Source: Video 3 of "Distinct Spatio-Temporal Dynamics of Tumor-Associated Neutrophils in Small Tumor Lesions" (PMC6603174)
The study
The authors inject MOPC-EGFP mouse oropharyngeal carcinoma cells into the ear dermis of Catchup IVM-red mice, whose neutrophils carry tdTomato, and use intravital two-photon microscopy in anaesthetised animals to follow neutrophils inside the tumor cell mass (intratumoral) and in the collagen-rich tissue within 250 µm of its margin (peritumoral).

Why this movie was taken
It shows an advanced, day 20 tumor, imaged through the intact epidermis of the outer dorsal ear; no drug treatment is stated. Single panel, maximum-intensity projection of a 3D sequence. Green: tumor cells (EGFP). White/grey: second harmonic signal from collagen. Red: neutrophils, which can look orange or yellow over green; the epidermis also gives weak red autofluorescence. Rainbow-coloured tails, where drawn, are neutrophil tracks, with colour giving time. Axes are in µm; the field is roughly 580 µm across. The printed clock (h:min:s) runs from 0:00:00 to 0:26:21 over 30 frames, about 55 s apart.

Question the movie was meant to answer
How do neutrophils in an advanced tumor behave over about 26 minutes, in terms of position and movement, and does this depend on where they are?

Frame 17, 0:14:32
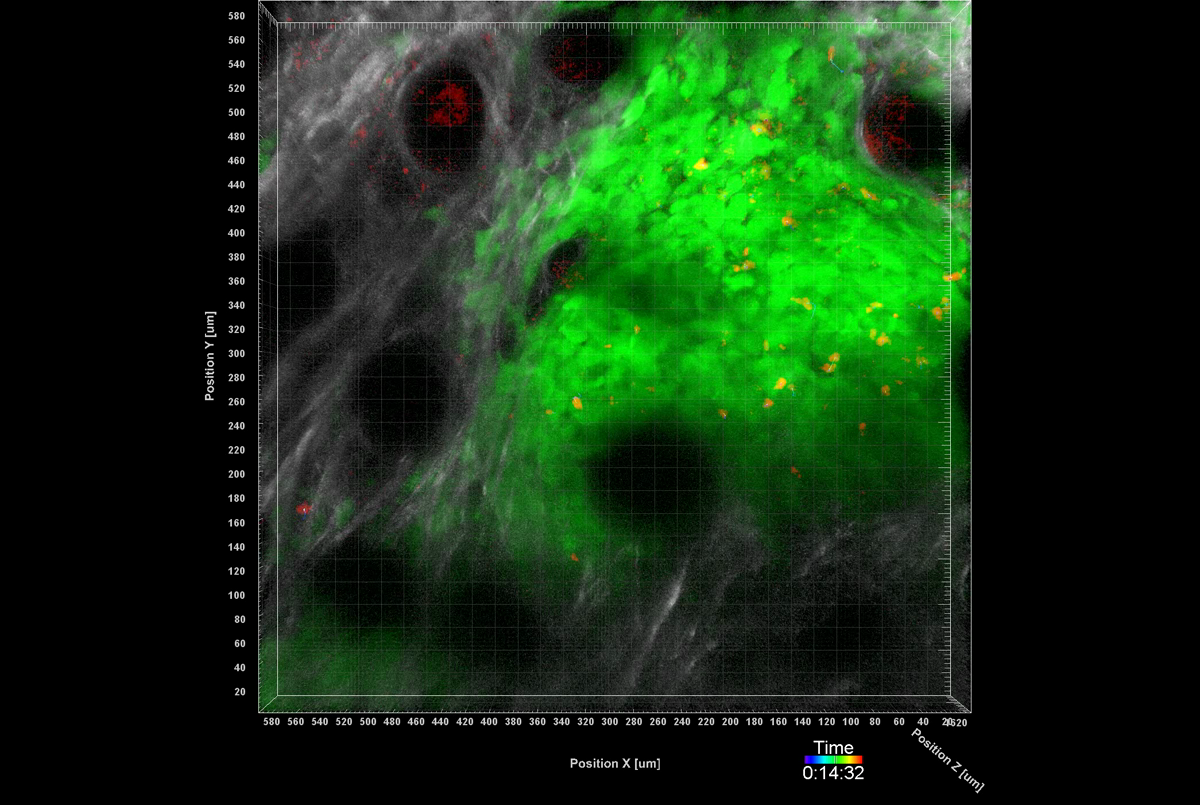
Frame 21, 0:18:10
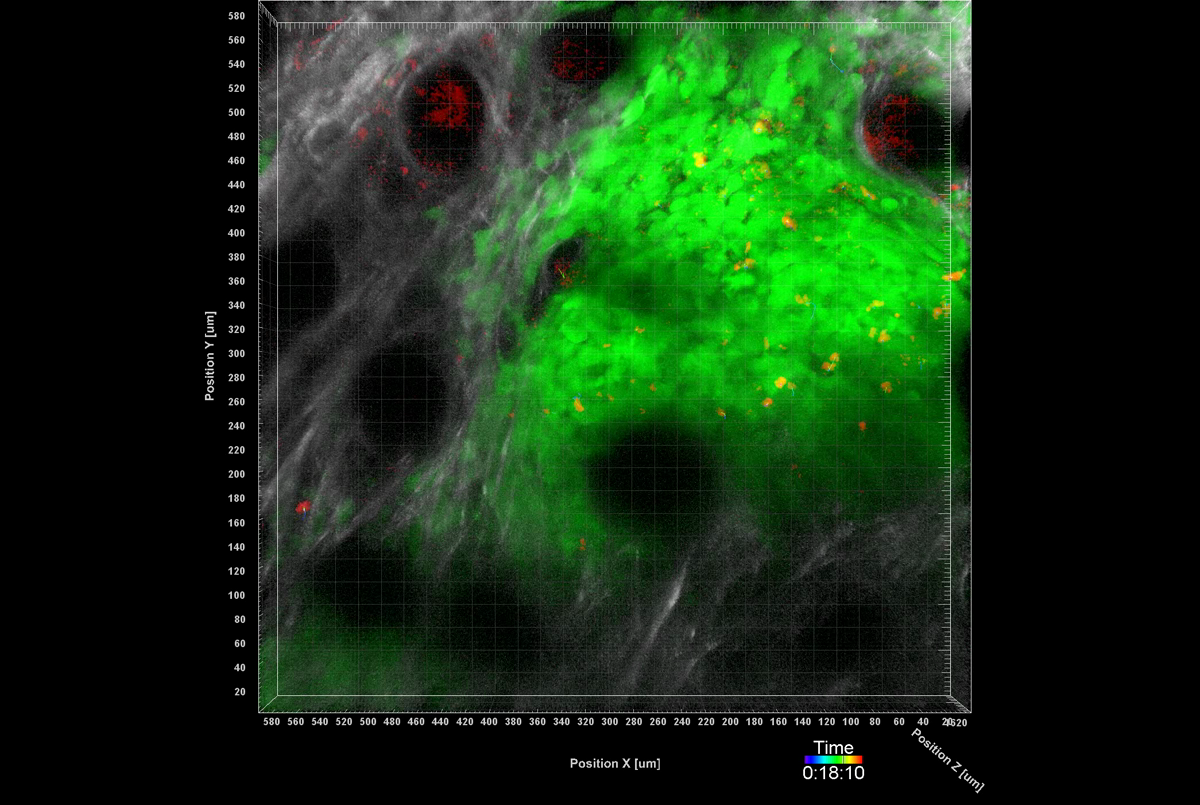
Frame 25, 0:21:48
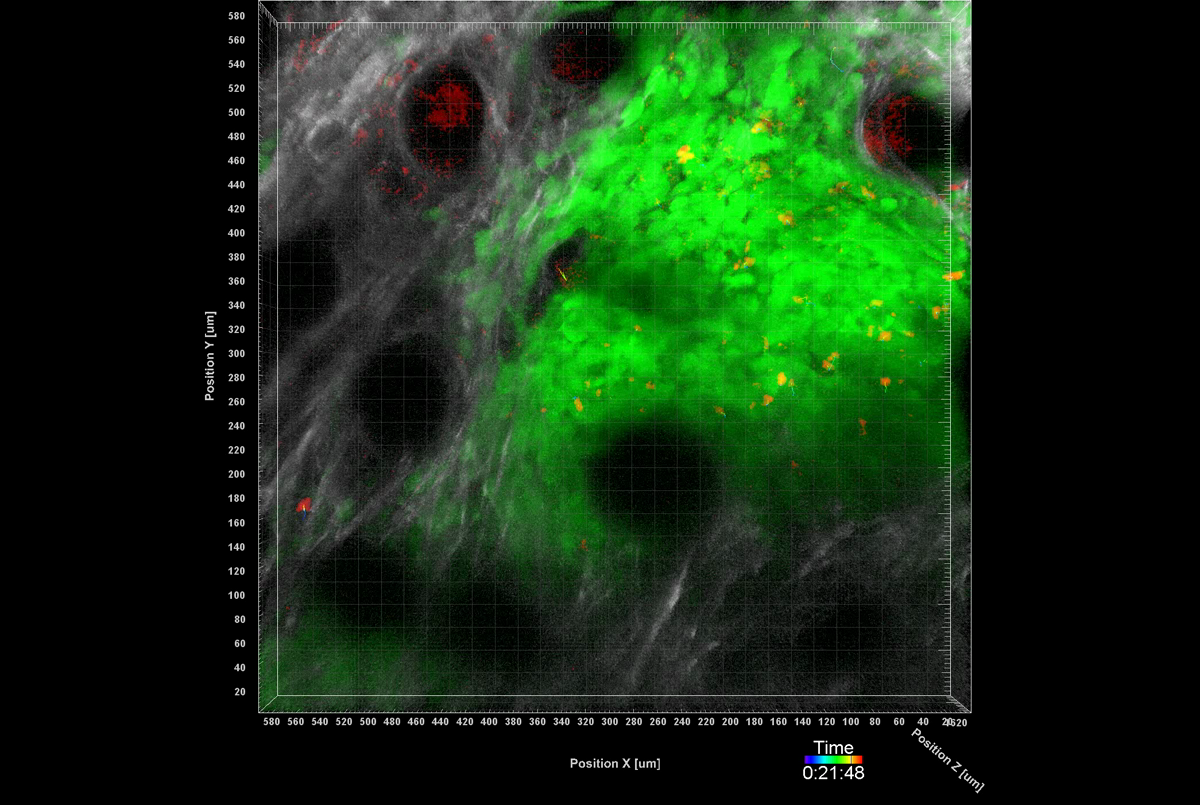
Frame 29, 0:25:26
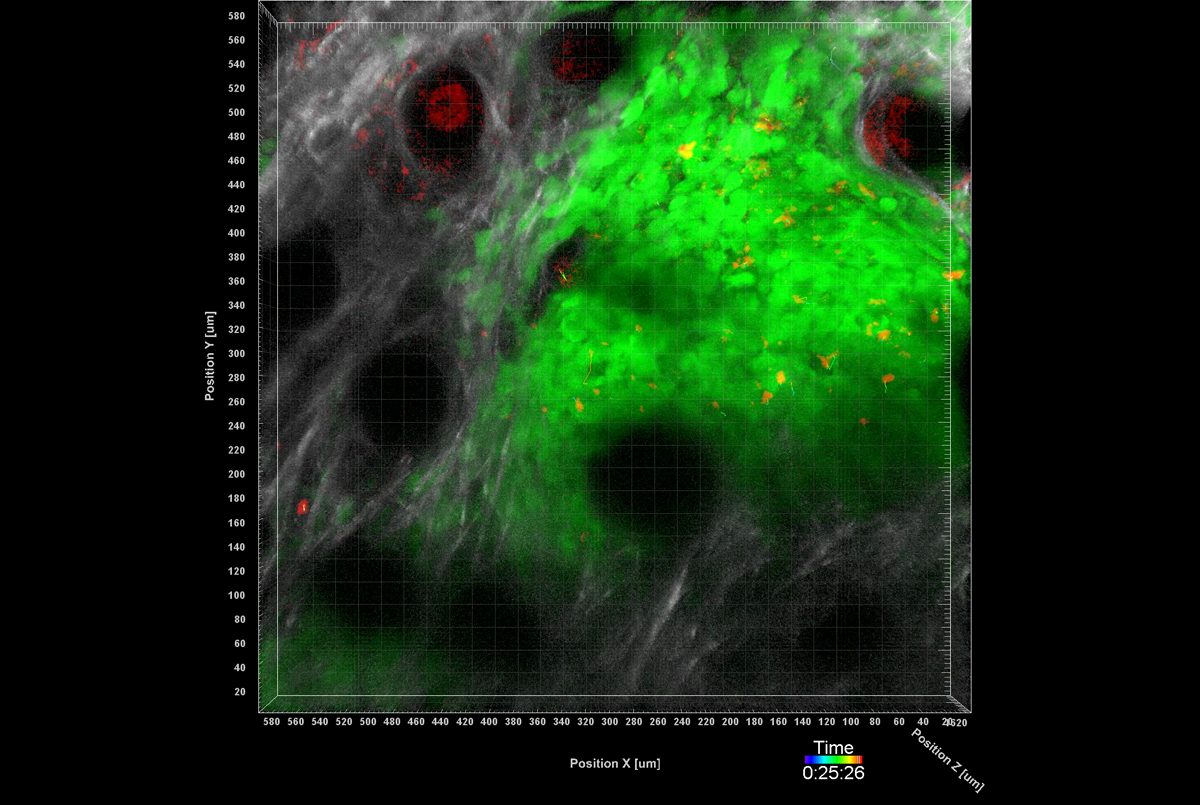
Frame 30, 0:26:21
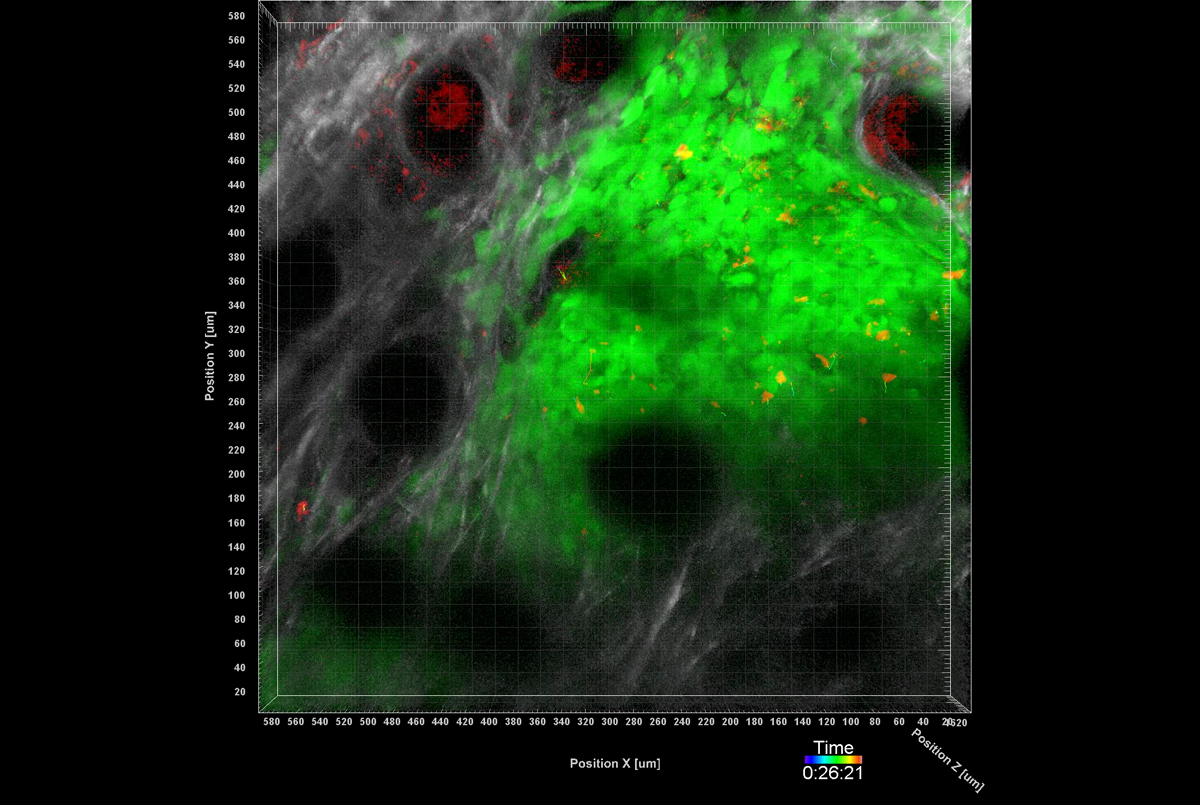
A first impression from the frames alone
One neutrophil crosses tumor tissue at full crawling speed while nearly all others stay put. Seen: a body that was only a faint spot at frame 25 becomes distinct, elongates and runs about 27 µm in under four minutes, then slows and shrinks. Established elsewhere: about 8 µm per minute is normal in infected footpad. Inference: crowding alone does not explain the arrest. The runner may be a recent arrival that has not yet become retained, or this lobe may be more permissive. This suggests a mixed population, newcomers that crawl and residents that are held.

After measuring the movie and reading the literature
One fast neutrophil in an otherwise still tumor
In one movie of a 20-day-old mouse ear tumor where neutrophils barely move, a single neutrophil crawls about 27 µm in under three minutes before stopping and fading, and the movie cannot show whether it is a newcomer, a resident making a burst, or a cell passing above or below the tumor.

What decides the interpretation cannot be tested here: the movie has no cell-age label, no visible vessel dye and no depth. What can be checked is the run itself, and it is real.

Neutrophils in this 20-day tumor hardly move; the median speed over 72 automatic track segments is 1.1 µm/min. One segment of the 72 is different. In the lobe near the collagen flank a faint patch at frame 25 becomes a clear body at 26, elongates at 27 and runs to frame 29, covering about 27 µm in 2.7 minutes, about 10 µm/min; at frame 30 it is nearly stopped and small. The lobe drifts only about 2 px in the whole movie, close neighbours stay put, and the authors' drawn track joins the same points.

Compared over equal six-frame windows, the runner moved at 7.3 µm/min, while none of 906 windows from the other segments reached 5. So the residents I could see did not make such bursts. A more permissive search gave four other places at 6 µm/min or more, which proved to be flickering specks or linking jumps. It also under-measured the runner (5.4-6.7), so faint or very fast cells may be missed. As a speed control, day-0 tracking gave 7.1 µm/min against the paper's 8.8. In Video 4, of another age and drug-treated, none of 16 intratumoral segments ran this fast, against 4 of 33 peritumoral.

Why this cell ran is open. It dims in and dims out, as a cell passing through depth would (inference). A newcomer, a bursting resident, a motile minority, or a stromal cell projected over tumor each remain at about 20-25%. Still neighbours in the same lobe speak against permissive tissue. 'Crowding alone does not explain the arrest' would need the runner to be inside packed tumor, which is not shown.

The paper already plots the fact. Fig. 2I shows 3 of 97 intratumoral cells after day 14 at about 7.0-7.7 µm/min, above a median of about 1.6; the runner's mean falls among them, though that it is one of those dots is inference. The text calls these cells 'rather sessile' and the passages read do not discuss the outliers. Figures 1 and 3 do not show this cell. A 2024 review also separates confined from migratory neutrophil tracks in another tumor. A rare fast cell is therefore ordinary. Whether arrest comes with time in the tumor remains to be tested by photoconversion with labelled vessels and full z-stacks.

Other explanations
(a) Newcomer not yet retained, about 25%: FOR, first seen at frame 25 and as fast as the authors' day-0 cells (8.8 µm/min). AGAINST, appearing in a projection is not arrival; no age label. 
(b) Resident making a burst, about 22%: FOR, it stops at frame 30. AGAINST, 0 of 906 six-frame windows in other segments reached 5 µm/min, so bursts by the visible residents are rare or absent over this time. 
(c) Motile minority or permissive lobe, about 20%: FOR, Fig. 2I outliers. AGAINST, neighbours in the same lobe are still, which speaks against permissive tissue. 
(d) Stromal cell above or below the tumor projected onto green, about 20%: FOR, peritumoral cells at day >14 have median about 6 µm/min, and Fig. 1B shows tumor, collagen and epidermis stacked in depth. AGAINST, no SHG strand on the path. Not decisive. 
(e) Intravascular crawling, about 8%: FOR, no vessel dye visible here and a dark gap lies beside the path. AGAINST, the path does not follow a visible tube. 
(f) Artefact or several cells linked, about 5%: AGAINST, the body itself moves, with still neighbours and no other candidate on the path.

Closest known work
Nearest: PMC6603174 (source, opened): same movie type, intratumoral cells mostly slow, 3 of 97 at 7.0-7.7 µm/min plotted but not discussed. PMC11493610 (2024 review, opened at passages): limited neutrophil motility in Lewis lung carcinoma, with confined and migratory tracks coloured separately in its figure legend; differs in tumor and in including bacterial-particle treatment, and the passages read do not tie motility to cell age. PMC4479041 (abstract only): photoconverted skin neutrophils followed to lymph nodes. PMC9048291, PMC10808449 (abstracts only): photolabelling separates new from retained T and NK cells in tumors. Left as new: only a description of one cell's run-and-stop time course. The link of speed to time since arrival was not found for tumor neutrophils in this limited search, and is untested here.

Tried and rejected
Drift or focus as the cause: rejected. Tracker splice: rejected by the body and the otherwise empty path. Other fast runners: the permissive tracker's other places at 6.0-8.4 µm/min were displayed and were flickering specks or linking jumps; slower candidates were only partly inspected. Repeated route from the frame 14-17 patch: too faint and beside a large cell, not claimed. Video 4 repeat: 0 of 16, small and drug-treated. Run-and-pause in other cells: 0 of 906 windows at 5 µm/min or more. Visible channel on the path: not supported.

